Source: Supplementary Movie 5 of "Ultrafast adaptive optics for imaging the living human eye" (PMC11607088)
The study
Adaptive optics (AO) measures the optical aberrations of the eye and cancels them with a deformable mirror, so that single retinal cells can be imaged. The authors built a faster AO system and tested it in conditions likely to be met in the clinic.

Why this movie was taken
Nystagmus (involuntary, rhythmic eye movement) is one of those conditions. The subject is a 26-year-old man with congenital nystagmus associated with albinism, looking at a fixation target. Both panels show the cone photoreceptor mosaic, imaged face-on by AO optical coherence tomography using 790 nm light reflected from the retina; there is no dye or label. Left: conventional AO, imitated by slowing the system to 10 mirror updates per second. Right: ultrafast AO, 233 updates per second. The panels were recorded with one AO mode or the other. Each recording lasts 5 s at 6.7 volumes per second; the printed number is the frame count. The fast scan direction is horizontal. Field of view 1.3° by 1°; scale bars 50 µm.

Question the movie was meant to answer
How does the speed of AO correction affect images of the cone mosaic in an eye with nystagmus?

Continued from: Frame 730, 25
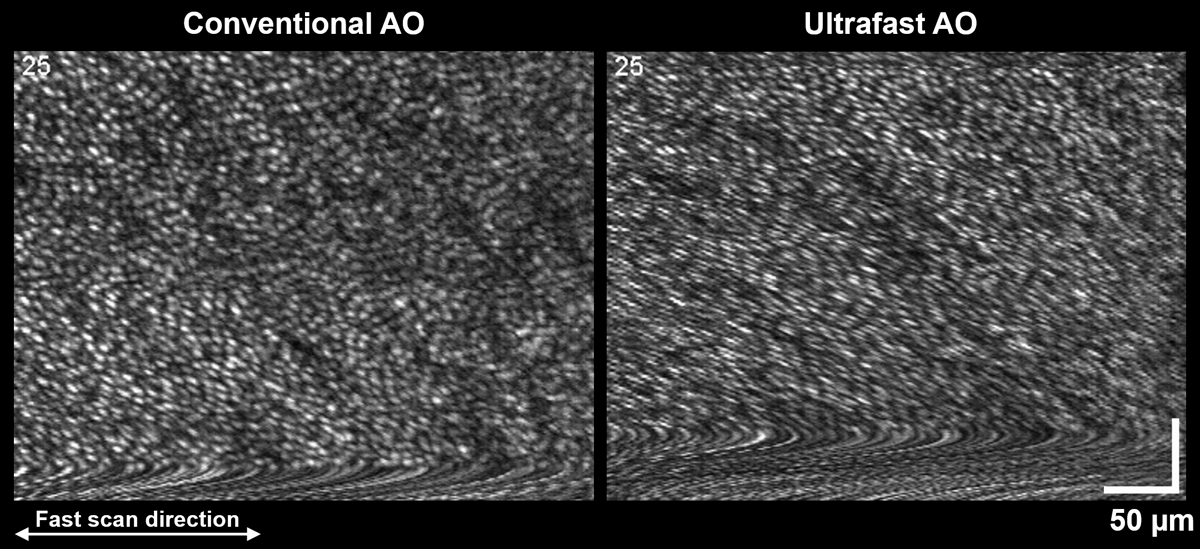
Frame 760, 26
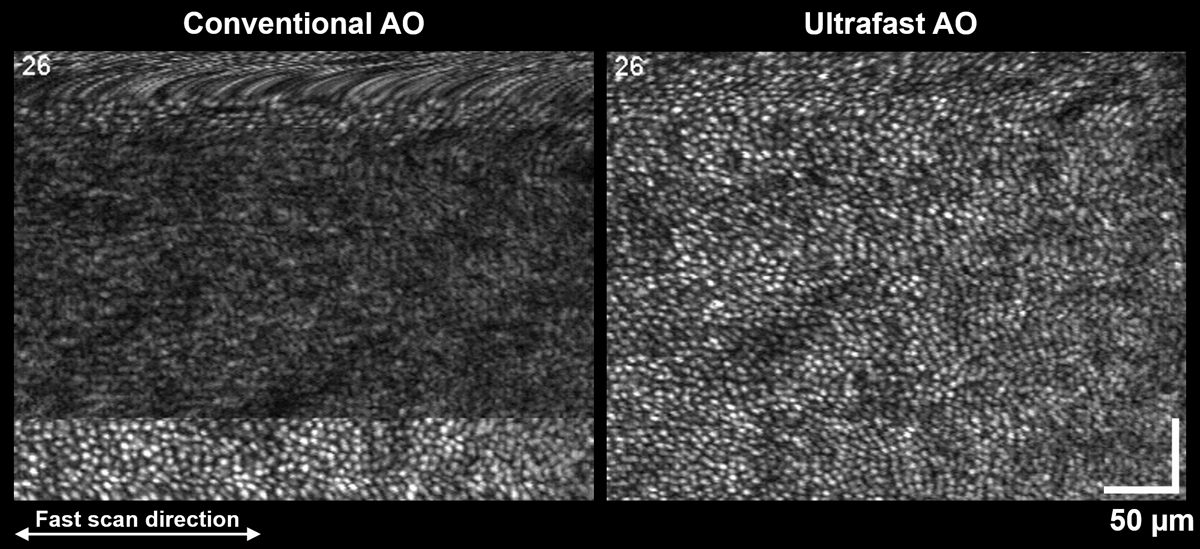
The eye finishes a quick phase in both recordings and then holds fairly steady, probably in a foveation period, so the comparison missing at clock 25 is now available. In the ultrafast recording, cones are briefly flattened and slanted, become round and separate by about 25 ms, and stay so without a dark interval.

In the conventional recording, streaked cones curve and flatten as the movement ends but remain fairly bright. Near 27 ms they dim within a few scan lines and merge into faint texture, although the eye is slowing. They stay lost until a step near 123 ms reveals crisp, round cells. The changes near 80 ms in the last volume, then 27 and 123 ms here, are about 97 ms apart, so all three were very likely mirror refreshes. The middle one made focus worse, probably because it used wavefronts measured during the quick phase. An outdated correction can blur cones, as at clock 24, but here a fresh, mistimed one did, costing most of the calm view.

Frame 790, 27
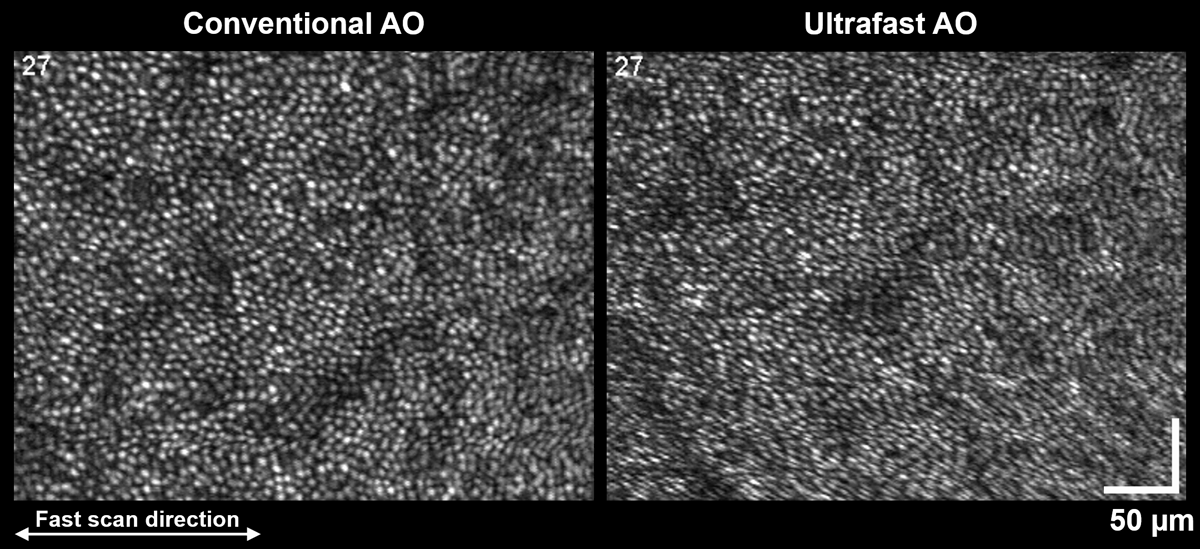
The eye in the conventional recording stays nearly still, probably extending its foveation period, so the correction set late in the last volume keeps the cones in focus. They are separate and nearly round from the start, with a slight slant and a small wobble near 115 ms. An oblique dim patch lies almost where it did in the blurred volume, so much the same retina is in view: the cones lost there were hidden by residual aberration, not absent or abnormal. A refresh was due near 70 ms, but no step appears, presumably because the optics had barely changed.

In the ultrafast recording the eye has left its calm and begun an accelerating slow phase. Cones lean and flatten progressively without hooking, and the dim patch has moved about 70 µm in the direction they lean. They remain narrow and mostly separate, without steps. This recording has the harder motion, but with no quick phase in either volume, the conventional system's main weakness goes untested.

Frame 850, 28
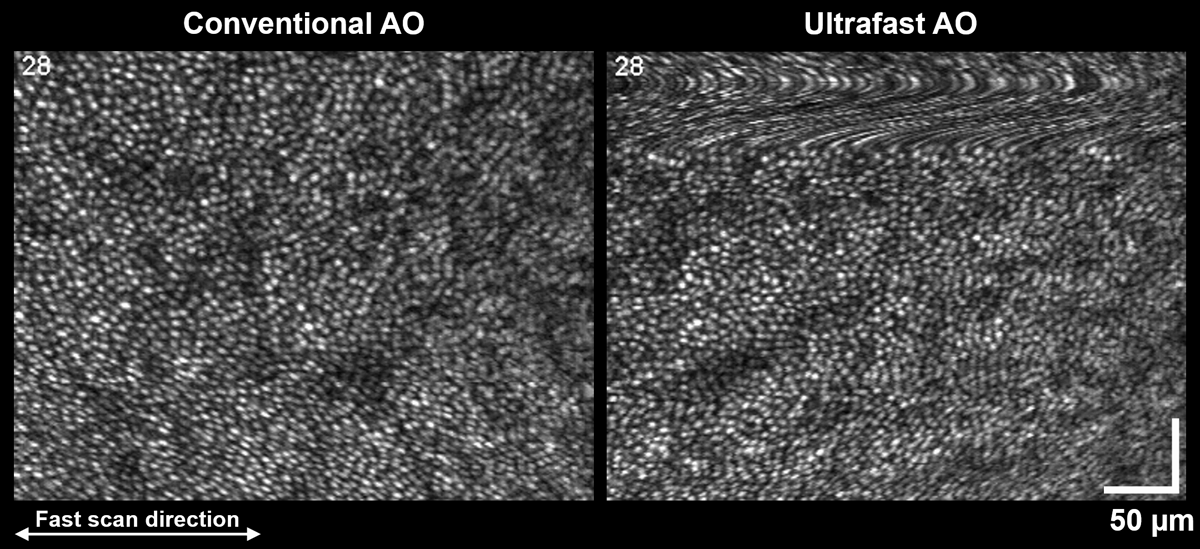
The eye in the ultrafast recording ends its slow phase with a quick phase, and its cones refocus as soon as it settles. They hook near 10 ms, about 330 ms after the previous reversal, then streak until roughly 32 ms. Just below, they are separate and nearly round, with no dark interval or step. The oblique dim patch has moved about 100 µm back against its slow-phase shift, so the quick phase largely reset gaze. The following calm is probably another foveation period.

In the conventional recording, the eye stays slow, then drift grows: cones slant mildly at first and lean more from about 105 ms, while remaining resolved. A subtle change near 110 ms lies close to the refresh expected at 114 ms, but increasing shear could explain it. The eye has now gone at least 460 ms since its last reversal, exceeding the intervals I listed before. Only the ultrafast recording faces a quick phase here, so its prompt recovery has no slow-correction counterpart.

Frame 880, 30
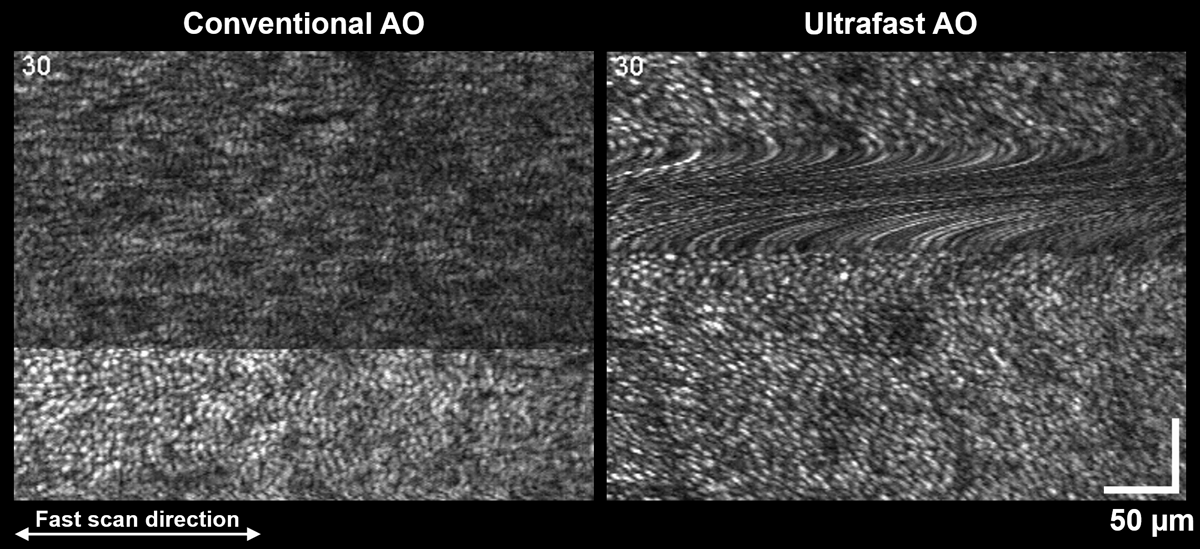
The eye makes fast movements in both recordings, filling the gap at clock 28, and again only the ultrafast cones refocus soon after it settles. Its first, about 30 ms long, runs opposite to the usual quick phases of this recording, follows a reversed drift and turns near 96 ms of volume 29. The drift then swings back, and an ordinary quick phase begins about 85 ms later. Beat direction in infantile nystagmus can depend on which side of a null zone the eye lies [PMC6077220], so gaze near such a zone is a possible cause. Cones separate by about 110 ms after the first movement. During the second they lose about half their contrast for some 17 ms and return, round, along one line near 67 ms, then slant as drift resumes.

In the conventional recording, the next clear reversal comes about 540 ms after the last, near 82 ms of volume 29. Cones streak, then dim near 100 ms, between expected refreshes, so pupil movement probably outdated a working correction, as at clock 24. Shear soon falls, but cones stay lost until a step 100 ms into volume 30. An intermediate refresh probably fell near the volume boundary without helping, perhaps because its wavefronts included the quick phase. The cones that reappear are bright but less cleanly separated than at clock 28, so correction may remain incomplete; a different retinal patch could contribute.

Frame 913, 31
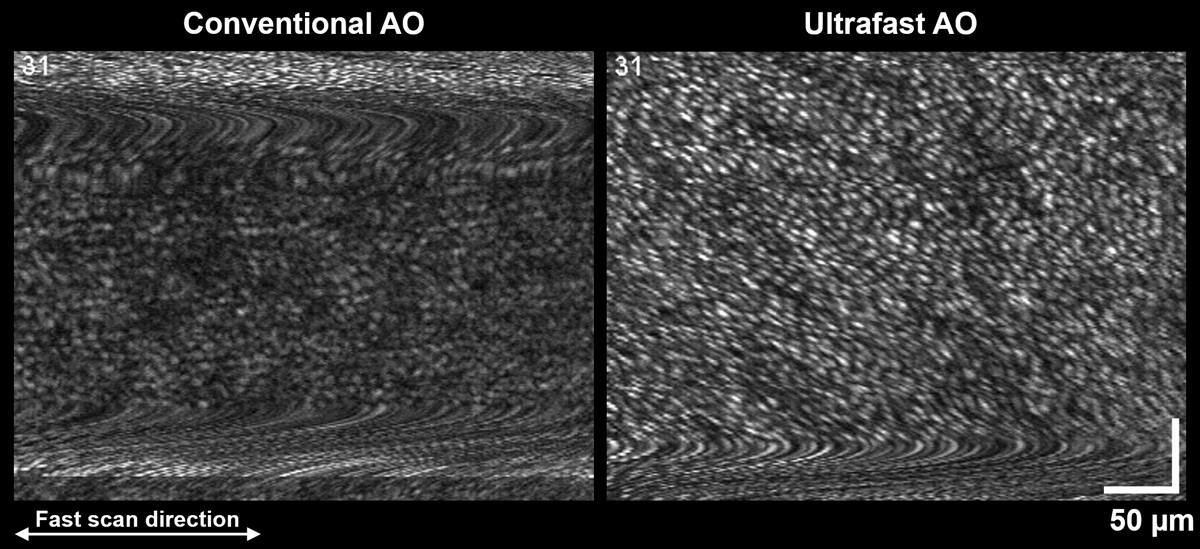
The eye makes two fast movements in the conventional recording, and its cones lose focus during the calm between them. Bright flattened rows last about 12 ms, so the earlier correction survived the start of the first movement. The cones then dim, hook near 25 ms and stay coarse and poorly separated from about 47 to 117 ms, despite little shear. A refresh was expected near 47 ms, where texture changes slightly, but it did not restore them.

As the eye speeds up again, apparently in the opposite direction to the opening movement, the streaked cones brighten until about 142 ms, then dim along one scan line, on schedule for a refresh. Probably the returning pupil briefly matched the old correction, as suggested at clock 21, and the refresh replaced it with one measured mainly during the preceding calm, already outdated.

In the ultrafast recording, an accelerating slow phase slants the cones, which stay separate until a hook near 133 ms, about 250 ms after the last. Recovery from this quick phase is not yet visible.

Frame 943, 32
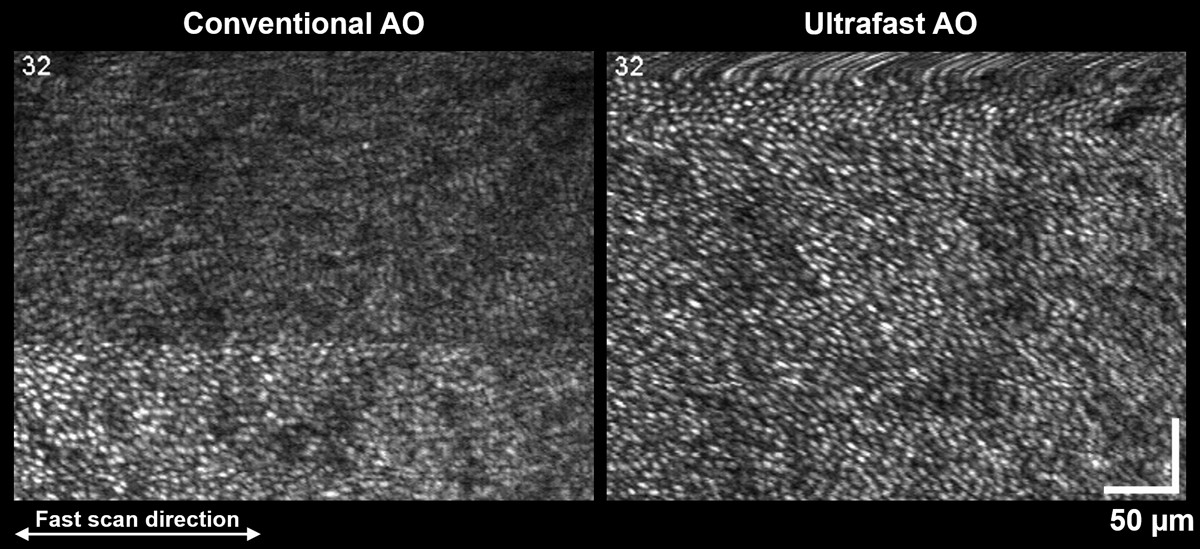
The eye settles after quick phases in both recordings, so this completes the comparison left open at clock 31: the ultrafast cones refocus in time to use the calm, while the conventional ones mostly do not. In the conventional recording, fast movement is over by the start of the volume, yet cones stay dim and finely smeared for about 97 ms despite little shear. A step then reveals bright, separate, slightly slanted cells. It comes roughly 105 ms after the abrupt dimming in the last volume, close to one update interval. This supports the view that the earlier refresh applied an already outdated correction, which then spoiled the calm until it was replaced. The gain is weaker toward the right; less reflective retina or residual aberration could explain that.

In the ultrafast recording, streaks end by about 12 ms and separate cones follow with no dark interval. Near 25 ms their slant changes direction, so the eye begins drifting the other way, probably starting another slow phase. Cones stay resolved to the end.

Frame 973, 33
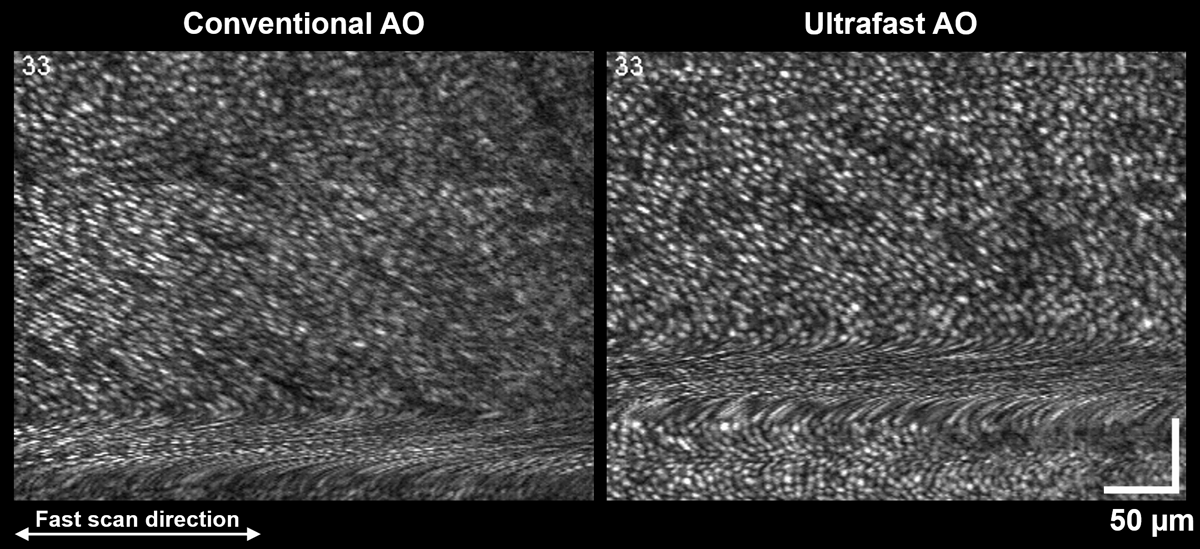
The eye makes a quick phase in both recordings, and only the ultrafast cones have refocused by the end of the volume, although the conventional movement started later. In the ultrafast recording, drifting cones stay separate until a hook near 99 ms, about 265 ms after the last, then streak and curve again. By about 124 ms they are round and distinct, with no dark interval; a slight later wobble barely affects them.

In the conventional recording, an accelerating slow phase slants the cones more and more. They sharpen modestly near 44 ms, mainly toward the left, exactly when a refresh was due, so this was probably a small correction for drift, as at clock 25. The eye reverses near 119 ms and the flattened cones stay bright for about 20 ms, then dim near 140 ms. The next refresh was due at about 141 ms, so the mirror may have applied wavefronts measured partly mid-movement, but pupil movement outdating the old correction could look similar. Recovery is not yet visible.

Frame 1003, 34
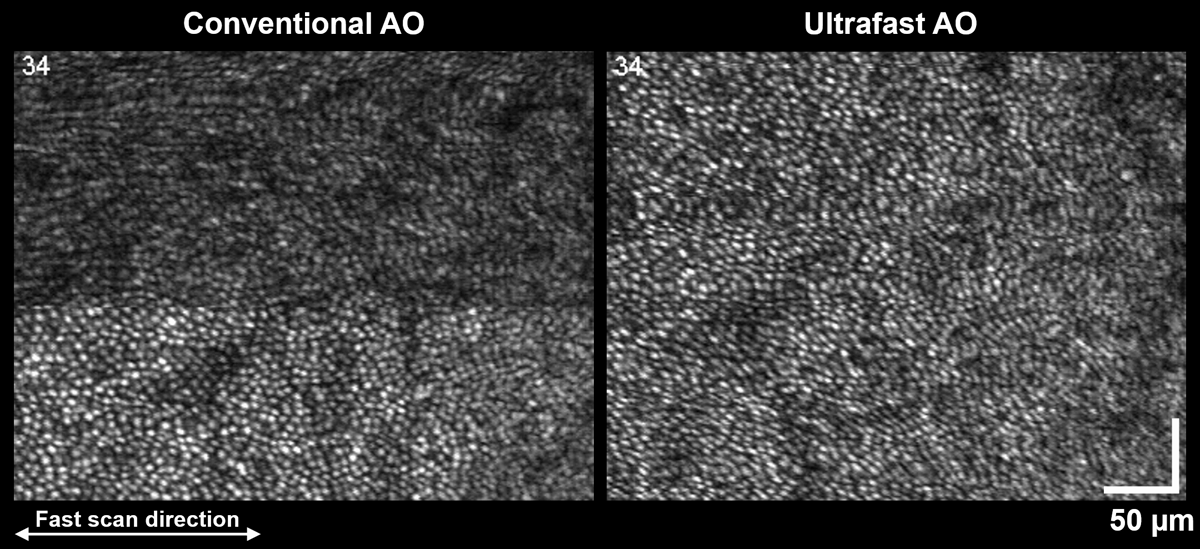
The eye settles after its quick phase in the conventional recording, completing the recovery left open at clock 33: most of this calm is lost to blur until the mirror catches up. Streaked cones flatten and straighten within about 30 ms, then stay dim and poorly separated despite little shear, regaining only slight texture. A step near 85 ms reveals bright, round, distinct cells. It comes about 95 ms after the abrupt dimming late in the last volume, close to one update interval. The dimming was therefore probably a refresh using wavefronts measured partly mid-movement, rather than pupil movement alone outdating the old correction.

In the ultrafast recording, the eye has no new quick phase. Its cones begin slightly slanted, become rounder midway, then lean again as drift grows, staying separate over most of the field without a refresh-like step. They are dimmer on the right, probably because less reflective retina has entered the field, though uneven residual aberration could contribute.

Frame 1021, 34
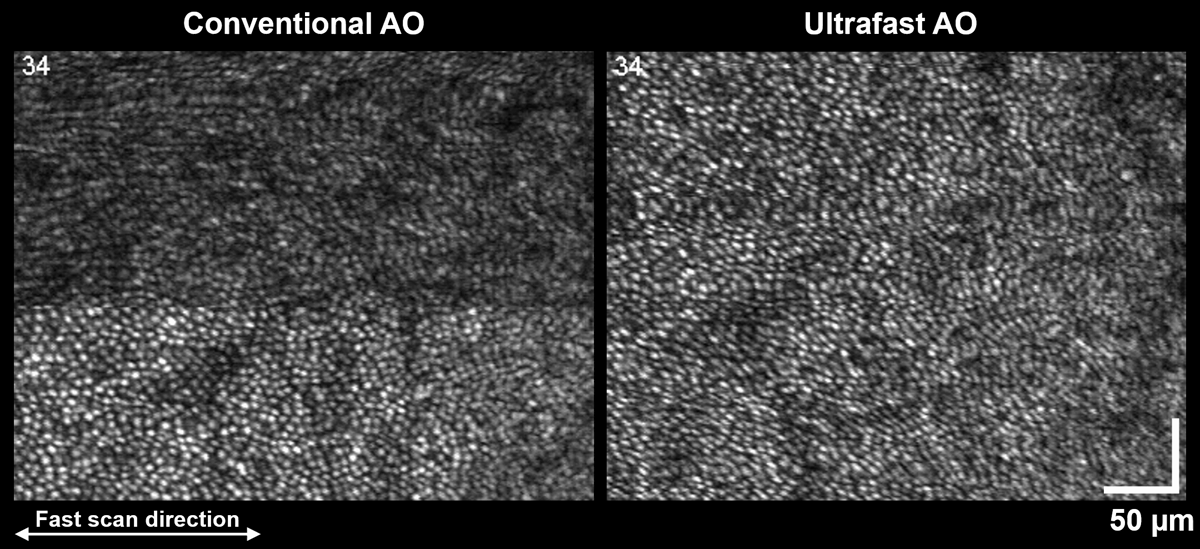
The eye and its cones show nothing new: both panels repeat volume 34, with every cone, the step near 85 ms in the conventional recording and the dim patches unchanged. A living eye, least of all one with nystagmus, would not reproduce the same motion distortion twice, so this is a held image rather than a steady gaze. At 6.7 volumes per second, 34 volumes fill the 5 s recording, so it has probably ended. Whether the cones just restored in the conventional recording would have survived the next quick phase remains unseen.

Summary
The cones stay fixed in their mosaic while unstable ocular motor control swings the eye, shifting its pupil and aberrations relative to the mirror. Both recordings (5 s, 34 volumes) show drifts, often accelerating, ended by quick phases in one usual direction: 13 in the conventional and 16 in the ultrafast recording, roughly 160 to 580 ms apart and often near 300 ms. Six further fast movements run the other way (conventional volumes 5, 8, 24 and 31; ultrafast 1 and 29), some after reversed drift. This fits jerk nystagmus of variable rhythm and occasionally changing direction. The calm that often follows is probably a foveation period.

In the ultrafast recording, cones lose about 30% of their contrast at the fastest moment, and about half in volumes 15 (2.1 s) and 30 (4.4 s), but recover within about 25 ms. In the conventional recording, steady drift or calm leaves cones resolved (most of volumes 25 and 27), but quick phases often cost about 100 ms or more of focus. Single-line steps restore them in volumes 24, 26, 30, 32 and 34; many steps lie about 96 ms apart, matching mirror updates. Some corrections became outdated; others, probably measured mid-movement, worsened focus (about 26 ms into volume 26).

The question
Faster correction keeps cones resolved through more of the nystagmus cycle, mainly by preserving the calm after each quick phase. Contrast along single scan lines, which eye motion barely affects, is below 70% of the typical ultrafast value in about 41% of conventional lines but only about 2% of ultrafast ones. Volumes 26 and 32 are the best single comparisons, because the eye settles in both recordings and only the ultrafast cones refocus promptly. Conventional volumes 30 and 34 show sharp steps despite little shear, so residual aberration, not motion, hid those cones. The same cones can be matched between the recordings (volume 16, for example), so different retina is not the main reason. Volumes 10 and 27 show that slow correction suffices during gentle movement. Neither system removes motion distortion. With one subject and different eye movements in each recording, these percentages describe this movie, not a general benefit.

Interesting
First, the quick phases are irregular and sometimes reverse direction. In infantile nystagmus, beat direction can depend on which side of a null zone the eye lies [PMC6077220], so this subject may have been fixating near one; changing fixation effort is another possibility. I am confident of the variability and the reversals, not their cause. Strip-based retinal tracking over longer recordings, with varied attention and gaze angle, could test it.

Second, conventional cones often stay sharp or even brighten during the fast movement and fade only as it ends, as in volumes 13, 18 and 31, whereas ultrafast cones dip at peak speed. The pupil may sweep back through a position matching the old correction and then overshoot it, making aberrations partly predictable from eye position. I am moderately unsure, since brighter retina could contribute. Simultaneous pupil tracking and wavefront sensing would test it.

Third, cones sometimes curve or wobble after a quick phase, as in ultrafast volumes 24 and 33. This could be overshoot of the eye, or the crystalline lens oscillating, which after ordinary saccades lasts some 50 to 60 ms at about 20 Hz [PMC3995773]. My confidence is low. Tracking the retina, pupil and lens reflections together would separate them; an eye with a rigidly fixed implanted lens would be a useful control.

